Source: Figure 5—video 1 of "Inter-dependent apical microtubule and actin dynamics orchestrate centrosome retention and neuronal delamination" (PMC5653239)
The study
The authors film cells in living slices of chick embryo spinal cord and test what microtubules, actin and the centrosome do as differentiating neurons leave the neuroepithelium.

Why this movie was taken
It is the vehicle control (DMSO only) for slices treated with drugs that act on microtubules. Scattered neural tube cells were electroporated with GFP-GPI (green, cell membrane) and pCIG-Neurog2 (green, nucleus), which drives neuronal differentiation; both markers share one colour. The cells chosen had a basally placed nucleus and a long process reaching the ventricular (apical) surface. Transverse slice, wide-field microscopy, deconvolved maximum intensity projections, normally of 33–34 planes 1.5 µm apart. One image every 10 min; the printed clock runs from 0 to 290 min. The caption says a boxed region is magnified; the file has more frames than time points, so some may be repeats, zooms or annotations. Scale and orientation are not stated for the movie.

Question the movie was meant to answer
How do a differentiating cell and its long process behave over several hours in medium with vehicle only?

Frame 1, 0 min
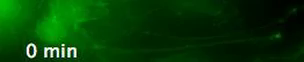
Newborn neurons in this spinal cord slice still span the neuroepithelium, each probably with its cell body near the basal side and a thin apical process reaching toward the ventricle. Forced Neurog2 pushes electroporated cells out of the progenitor programme. GFP-GPI outlines their membranes, while the Neurog2 construct marks nuclei with the same signal, so crowded somata merge into a bright haze.

In this tissue, cells are normally anchored apically by cadherin-based junctions linked to an actin cable, with the centrosome and primary cilium at the endfoot. From earlier work in chick spinal cord, a differentiating neuron can constrict its process just behind the endfoot, shed the apical tip by actomyosin-driven abscission, and withdraw the rest toward its soma. Microtubules run along the process and could support it or contribute to these steps. Here only vehicle is present, so the movie shows what the process does when microtubules are left undisturbed.

At 0 min, at least two long, slender processes run away from the hazy somata. The clearest ends in a bright, compact swelling, probably its apical endfoot; another ends in a fainter tip nearby. Neither shows an obvious break, but the dim shafts and projected depth mean that continuity and attachment cannot be confirmed from one frame.

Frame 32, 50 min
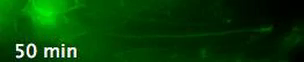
The neighbouring neuron appears to be withdrawing its apical process, while the main neuron keeps its own extended. The fainter tip moves basally in modest steps over the first 40 min, then makes a larger jump by 50 min, ending as a small spot well behind the main endfoot. The main endfoot shifts far less, so slice drift alone cannot explain this. The last step is less certain because the faint shaft is barely visible and the spot could belong to another cell.

This would fit loss of apical attachment followed by retraction, but no constriction or shed apical particle is resolved, so abscission remains a guess.

The main process stays traceable and looks straighter, as if under tension. From about 30 min its compact endfoot stretches along the apicobasal axis, probably through membrane or cytoskeletal remodelling at the tip, perhaps before detachment. The basal somata shift and brighten, but overlap and focus prevent assigning that to this neuron.

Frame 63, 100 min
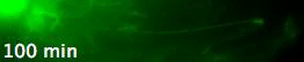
The neighbouring neuron is probably still pulling its apical process back toward the basal side. A small bright spot continues the earlier tip's path, repeating the size of the 50 min jump at 60 and 70 min, then making much shorter steps from 80 min. It ends more than a third of the main process's visible length behind its 50 min position. The fast phase followed about 40 min of slow movement, which would fit a last tether giving way and then slower actomyosin-driven shortening, though the faint shaft leaves identity uncertain and the final position is ambiguous among other specks.

The main neuron keeps its long process. Its endfoot shifts slightly basally, but the weak apical signal beyond it shifts similarly, so tissue drift explains most of this. The stretched endfoot shortens by 90 min and lengthens a little again at 100 min without a visible break, so its shape fluctuates, which weakens my suggestion that stretching preceded detachment. The shaft's renewed curve weakens the reading of rising tension.

By 90–100 min a second, fainter fibre converges on this endfoot from one side, probably a neighbouring process ending close by. Brighter basal somata cannot be assigned to either neuron.

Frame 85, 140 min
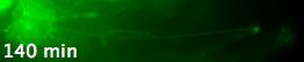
The main neuron is still holding its apical process extended in vehicle. Its endfoot shifts slightly, but the weak apical signal beyond shifts by a similar amount in the same direction, so tissue drift explains most of the movement and there is no clear withdrawal. The endfoot goes from elongated to compact again, probably through local membrane and cytoskeletal remodelling, and the faint shaft behind it shows no resolved constriction or break. The second fibre is now plain: from 110 to 130 min it runs obliquely to the side of this endfoot, so two processes probably end close together here.

There is also activity on the basal side. By 120–130 min a short, brighter process with a blunt tip projects from the crowded somata toward the ventricle, then its tip lies clearly closer to them at 140 min. It could be the neighbouring neuron's shortened process in a late phase of retraction, or another cell's protrusion extending and withdrawing. I cannot link it securely to the earlier spot, so the neighbour's track effectively ends near 100 min.

The brightest basal soma recedes basally by several times the apicobasal drift seen at the endfoot, perhaps moving out of the epithelium or out of focus.

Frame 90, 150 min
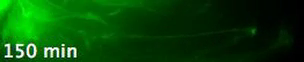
The main neuron still holds its apical process out, now 150 min into vehicle. Its endfoot stays compact and moves only slightly basally, about as far as the weak apical signal beyond it. This again fits tissue drift better than withdrawal. The shaft behind the endfoot can be followed without a resolved break, although its basal part is lost among other fine fibres, so continuity to its soma is unproven.

The short basal process changes shape. Its blunt end becomes a spindle-like swelling with a thin, oblique extension pointing toward the ventricle, while the swelling itself barely moves. The cell may be sending out a new protrusion by actin-based growth, which weakens my reading of this process as simply retracting. However, several other curved fibres become visible nearby in the same 10 min and the somal haze changes too, so a shift in focal depth or basal tissue could instead have revealed an existing fibre or another cell.

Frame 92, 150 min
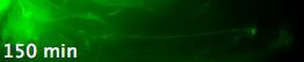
The neurons show no new behaviour here, because the clock still reads 150 min and this is the same time point shown again. The main neuron's endfoot, its faint shaft, the weak apical signal beyond it and the spindle-like basal swelling with its oblique extension all keep their shape and position. The slight differences in the dimmest part of the shaft are no more than flicker between copies of one image, so they are not evidence of thinning or constriction.

The unchanged picture therefore says nothing about whether the endfoot is stably anchored, and it cannot settle whether the basal extension is new growth or an existing fibre brought into view. The main neuron's process is still extended after 150 min in vehicle, and only later time points can show whether it holds or withdraws.

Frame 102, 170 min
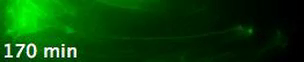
The main neuron's apical end is splitting into two domains, possibly the first sign of abscission. At 160 min the process still runs into a single compact endfoot, but by 170 min a second, fainter swelling sits just behind it, with a dimmer stretch between them. The shaft now bends into this new swelling, while the endfoot moves basally no further than the weak apical signal beyond it. The endfoot therefore seems to stay put in the tissue as membrane gathers behind it. The swelling lies on the shaft's own line, on the side away from the neighbouring fibre that has converged here since about 100 min, so that fibre does not explain it. This would fit actomyosin constricting the process behind an anchored tip, but a simple local membrane bulge could look similar. Separation is not established, and the long shaft has not clearly withdrawn.

Basally, the spindle-like swelling and its oblique extension are gone by 160 min, along with several nearby fibres. Their joint loss favours a shift in focus or tissue, weakening my suggestion of new protrusion growth. A small wedge-shaped profile nearer the somata cannot be linked securely to that cell.

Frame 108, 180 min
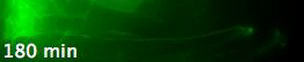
The main neuron keeps its apical tip in place, and the split at its end does not progress to separation. By 180 min the swelling behind the endfoot has faded into a diffuse bridge of GFP-GPI membrane joining shaft and endfoot, so this weakens my suggestion that 170 min was the first sign of abscission. A transient local bulge, with membrane then redistributing along the tip, is probably the simpler reading, although a constriction too fine to resolve or a fibre at another depth could still be hidden there.

Both the endfoot and the weak apical signal beyond it barely move, which fits continued anchorage without proving it. The shaft is clearer and sags more, arguing against a simple rise in tension along it.

Basally, the wedge-shaped profile dims while several fine fibres and cell outlines appear together. This again favours a shift in focus or tissue over new outgrowth, and probably helps explain the clearer shaft. The shaft can be followed further toward the somata, but crossing fibres still hide which cell body owns it.

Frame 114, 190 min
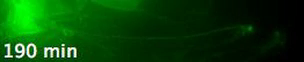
The main neuron still holds its apical process out after 190 min in vehicle, and its tip has not released the shaft. The endfoot stays at nearly the same apicobasal level, as does the weak apical signal beyond it, so there is no withdrawal. The GFP-GPI bridge behind the endfoot becomes a more granular, wedge-shaped patch, with faint membrane gathered to one side of the shaft's entry. That side is where the neighbouring fibre has run up to this endfoot since about 100 min, and a faint line still leads into the patch, so much of it is probably the neighbour's process end rather than folded membrane of this neuron. A small actin-driven protrusion from the endfoot would look similar. No isolated particle or clear gap appears, so abscission remains unsupported.

The shaft and endfoot shift slightly sideways together and the curve persists, giving no sign of rising tension. The shaft is dimmer and its basal part is lost again. Near the somata, a small irregular profile becomes more distinct and several oblique fibres appear as others vanish, which again suggests a change of focus or tissue position rather than coordinated outgrowth.

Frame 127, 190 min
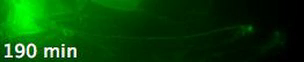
The neurons show no new behaviour here, because the clock still reads 190 min and this is the same time point held on screen. The main neuron's endfoot, the granular membrane patch behind it, the gently curved shaft and the weak apical signal beyond all keep their shape and position, and so does the small irregular profile near the somata. The faintest stretches of shaft differ only by flicker between copies of one image, so they are not evidence of thinning or a break.

The hold therefore adds no evidence that the endfoot is stably anchored, and it cannot show whether the patch behind the endfoot is this neuron's own folded membrane or an overlapping neighbour. What stands is that the process is still extended at 190 min in vehicle, with no resolved release of its tip. Only later time points can show whether that membrane rejoins the endfoot, spreads along the shaft or separates.

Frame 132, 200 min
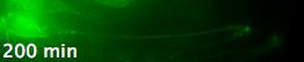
The main neuron still keeps its apical process extended at 200 min, and the membrane behind its endfoot has sorted into a fork rather than a separating tip. The endfoot moves slightly basally, but the weak apical signal beyond it moves about as far, so drift again explains this better than withdrawal. The shaft now runs through a faint membrane band into the endfoot, while a second, granular strand lies beside it and trails basally. The strand follows the course of the fibre that has converged on this endfoot since about 100 min, so it is probably a neighbouring process becoming easier to see, although a side protrusion from the endfoot could look the same. Abscission remains unsupported.

The shaft sags a little less, a change too small to show rising tension. Nearer the somata, the irregular profile gives way to a small spot on a thin fibre roughly in line with the shaft. It could be the shaft's basal stretch, but the gap between them is unresolved. The somal haze also redistributes and a neighbouring soma partly leaves view, so tissue movement or focus probably contributes.

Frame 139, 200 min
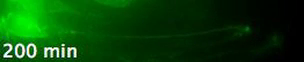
The neurons show no new behaviour here, because the clock still reads 200 min and this is the same time point held on screen. The main neuron's endfoot, the granular strand trailing basally beside it, the gently curved shaft, the small spot on the fibre near the somata and the weak apical signal beyond the endfoot all keep their shape and position. The apparent step in the faint middle of the shaft is present throughout the hold and changes only by flicker between copies of one image, so it is not evidence of a forming break or constriction.

The hold therefore cannot show whether the strand is a neighbour's process or a side protrusion of this endfoot, nor whether the shaft joins the basal fibre. The process remains extended at 200 min in vehicle, with no resolved release of its tip. If the strand later moves independently of the endfoot, that would favour a separate cell.

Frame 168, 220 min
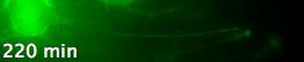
The main neuron's shaft may now be parting from the bright apical tip, making this the strongest hint of apical release so far. At 210 min the shaft's end bends toward the tip across a junction about half as bright as the shaft's end. By 220 min it finishes in its own small, brighter end, and the short gap before the tip has fallen almost to background. The shaft's end lies about where the 170 min swelling sat relative to the tip, so the process may be parting at the same site. The tip and the weak apical signal beyond shift sideways together while the shaft follows less, so the tip may be staying with the apical tissue as the shaft uncouples. Actomyosin constriction could do this, but a thin bridge may be hidden, and the shaft has not clearly retracted.

The granular strand now lines up with the tip, so part of it may belong to a neighbour. However, the tip can be followed back as this shaft's endfoot to before that strand was visible, so it is still most simply the main neuron's own.

Basally, a rounded soma outline and a kinked fibre appear as the small spot disappears. A focus or tissue shift could explain this.

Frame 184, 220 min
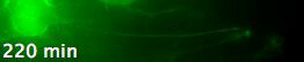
[clock 220 min] The neurons show no new behaviour here, because the clock still reads 220 min and this is the same time point held on screen. The shaft's small brighter end, the short gap before the bright apical tip, the granular strand leading into that tip and the weak apical signal beyond all keep their shape and position. Brightness along the last stretch of shaft varies only by flicker between copies of one image, so it is not evidence of beading or constriction.

The gap's persistence through the hold is therefore not a second observation of separation. It cannot tell a severed process from one joined by a bridge too thin or too deep to resolve, nor from a shaft that merely passed beside a neighbour's endfoot. If the shaft's end next moves basally while the tip stays with the apical tissue, release would be supported; if they rejoin, it would be weakened.

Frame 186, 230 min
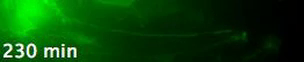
The shaft's end moves further from the bright apical tip by 230 min, modestly strengthening the case for apical release without proving it. The tip and the weak apical signal beyond move basally together, which looks like tissue drift; the shaft's end moves more than half as far again, so the dark gap widens and no bridge is visible in it. Drift cannot explain the difference, but fading of the shaft's dim end could contribute. A severed process would be expected to keep withdrawing, probably by actomyosin contraction.

The tip becomes angular, with granular membrane on its basal side continuous with the neighbouring strand rather than the shaft. A neighbour's process end lying against the main neuron's left-behind endfoot would look like this, as would an endfoot belonging to the neighbour alone.

Basally, a faint fibre now runs from beside the somata almost into the shaft, a possible link to its cell body. The rounded soma outline dissolves and a fuzzy wedge appears as the kinked fibre fades, so focus or tissue movement probably contributes.

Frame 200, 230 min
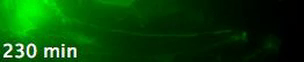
The neurons show no new behaviour here, because the clock still reads 230 min and this is the same time point held on screen. The shaft's blunt apical end, the dark gap before the angular tip, the granular membrane joining that tip to the neighbouring strand, and the weak apical signal beyond all keep their shape and position. Small differences in the faint strand and shaft are only flicker between copies of one image, so they are not evidence of beading, thinning or a new bridge.

The hold therefore adds nothing to the case for apical release: the gap has been seen at two time points, 220 and 230 min, and a thin or out-of-focus bridge could still cross it. It also cannot show whether the shaft is under contraction. If the shaft has been released, its end should next move basally by more than both the tip and the weak apical signal.

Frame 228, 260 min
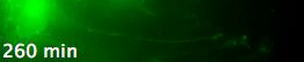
The main neuron's process now looks released from the apical tip: its end pulls back in one step and then pauses. Between 230 and 240 min the shaft's end swells and moves basally while the tip does not follow, roughly doubling the gap. By 250 min the swelling is a compact bulb, but through 260 min it keeps nearly the same distance from the tip. The weak apical signal drifts basally a little throughout, so drift does not explain the step.

At 240 min a faint thread may still run from the swelling toward the tip; it is not visible by 250 min. A last membrane bridge giving way would fit actomyosin-driven abscission, but an overlapping strand is possible. The pause after the thread is lost suggests that something still holds the process, perhaps adhesion along the shaft or its own cytoskeleton, while membrane gathers in the bulb. By 250 min the shaft also sags more, probably from lost apical tension.

The neighbouring strand stays beside the tip and fragments into spots by 260 min. A dim stretch separates its swelling from the compact tip, so the two may be different cells' ends. At 240–250 min the shaft can be followed almost to the somata, strengthening its basal link; that stretch fades at 260 min, probably out of focus.

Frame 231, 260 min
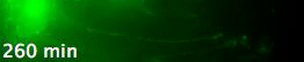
The neurons show no new behaviour here, because the clock still reads 260 min and this is the same time point held on screen. The shaft's swollen end, the dark gap before the apical tip, the spots left along the neighbouring strand and the weak apical signal beyond all keep their shape and position. The faintest membrane differs only by flicker between copies of one image.

The hold therefore adds nothing to the case for release, and its stillness cannot be added to the pause seen between 240 and 260 min. It does let the shaft's end be read more carefully: at 260 min it is an oblique, slightly two-part swelling rather than the compact bulb of 250 min, so membrane gathered there is probably still being reshaped. Further basal movement of this end, beyond any shift of the tip and the weak apical signal, would support a severed process. A return toward the tip would weaken it.

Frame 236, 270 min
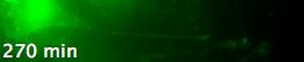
The main neuron resumes withdrawing its released process after the pause of 240–260 min, and this is the clearest evidence so far that the shaft has parted from the apical tip. Between 260 and 270 min the shaft's swollen end moves basally and widens its gap to the tip by about half, while the tip and the weak apical signal beyond stay put. That meets the test set at 260 min, and drift cannot explain it.

The sagging shaft also straightens, so the process is probably taking up slack as actomyosin shortens it, although a shift in tissue or focus could add to this. Its end stays swollen, with a short oblique point toward the ventricle, probably membrane gathered during withdrawal. The neighbouring strand's spots remain beside the tip, so that strand is not pulled along and belongs to another cell or stays attached apically; the tip's owner is still unproven.

The shaft's basal stretch fades as the somal haze broadens, which probably reflects focus rather than a break.

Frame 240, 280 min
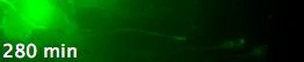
The main neuron's released process is withdrawing faster, which makes its separation from the apical tip hard to doubt. Its swollen end moves basally much further than in the previous 10 min, widening the gap by about half again, while the tip and the weak apical signal beyond move only slightly. Drift cannot explain that difference, and no bridge is visible.

The end becomes a compact, rod-like swelling, losing its oblique point, as trailing membrane is probably drawn in. The shaft bows again instead of staying straight, so my idea that it straightened by taking up slack does not hold. A process shortening mainly from its free end could bend like this, but actomyosin contraction and microtubule changes are not visible here.

The neighbouring strand still leads up to the tip and is left behind with it. A dimmer stretch separates the strand's swelling from the compact tip, so the tip could be the main neuron's shed endfoot lying against a neighbour's process end, or a part of that neighbour. Basally, a faint segment roughly in line with the shaft may link it to the somata, where curved outlines sharpen, probably through focus.

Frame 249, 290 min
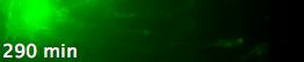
The main neuron is probably still withdrawing its released process quickly. A small swelling now lies much further basally, almost exactly on the path the shaft occupied at 280 min, with a faint fibre trailing from it toward the somata. The gap to the apical tip widens by roughly half again, while the tip and the weak apical signal beyond barely move. Retraction along the process's own track fits shortening from its free end, probably by actomyosin contraction and cytoskeletal disassembly, neither visible here. The step is about as long as the neighbouring process's fastest 10 min steps earlier, so such a speed is plausible in this tissue.

This last step is less secure than the one before. The shaft has dimmed, a short curved fibre has appeared nearby and the somal outlines have changed, so focus or tissue movement contributes and the swelling's identity rests on its position.

The tip still touches the neighbouring strand, so a shed fragment is not proven. Over the 290 min in vehicle, this process stayed extended for about 200 min, then parted from the tip region, pulled back a step, paused for about 20 min and withdrew with growing speed.

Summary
Newborn neurons leaving the neuroepithelium must give up their apical attachment and withdraw the process that spans the tissue. From other work in chick spinal cord, actomyosin-driven constriction lets a delaminating neuron leave its apical tip behind (PMC7892903), and the process is then retracted (PMC7252506); microtubules are thought to contribute. Here, GFP-GPI shows only membrane. A neighbouring neuron probably withdrew its fainter process during the first 100 min: slowly for 40 min, fast until 70 min, then slowly again. The main process stayed extended until about 200 min, its end shifting mostly with the tissue, while another fibre converged on its endfoot from about 90–100 min. A second swelling appeared on the shaft behind the tip at 170 min and blurred into a bridge by 180 min. The junction dimmed at 210 min, a gap appeared at 220 min and widened by 230 min. The shaft's end pulled back by 240 min, formed a bulb and paused until 260 min. It then moved basally in growing steps to 280 min while the tip and the weak apical signal beyond stayed nearly still. By 290 min a small swelling on the same path had probably withdrawn much further.

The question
Largely answered for the process. In vehicle, it stayed extended for over three hours, then parted from the apical tip region and withdrew toward the somata. The frames at 150 and 200 min show it extended, 220–230 min the first gap, and 260–280 min the clearest withdrawal; 290 min is less secure because the swelling is identified by position. The compact tip left behind can be followed back as this shaft's own endfoot, so apical abscission is the simplest reading. It is not proven: the tip touches a neighbouring strand, and a thin bridge could be missed. The soma was never securely identified, so cell body behaviour is unanswered. One vehicle slice cannot show what microtubules do.

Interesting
1. Withdrawal came as a step, a pause of about 20 min, then steps that roughly grew by half each 10 min. The neighbour's tip also crept before moving fast, at a similar top speed. Lost tension should recoil fastest at first, so residual adhesion along the shaft or gradual cytoskeletal disassembly may delay it. The delay varies: in another Neurog2 slice from this study the end held for about 10 min and then jumped (Figure 4—video 3), while in another vehicle slice it crept throughout (Figure 6—video 3). Moderately sure to 280 min. Test with faster imaging of myosin and microtubule reporters, and laser cutting of intact processes.

2. The 170 min swelling preceded the gap by about 50 min, and the shaft later ended at about the same distance behind the tip. It could be an early constriction that completes there, or a passing membrane bulge. Low to moderate confidence; another vehicle slice also shows a swelling behind the tip for tens of minutes before separation (Figure 6—video 3). Test with labelled actin and myosin in sparsely labelled cells at high resolution.

3. A strand that had run up to the endfoot since about 100 min remained when the shaft withdrew. Apical ends may lie bundled while each neuron releases independently, or the strand could own part of the tip. Fairly sure it stayed; unsure whose tip it is. Test with multicolour membrane labelling plus junction and centrosome markers, which would also reveal any shed fragment.

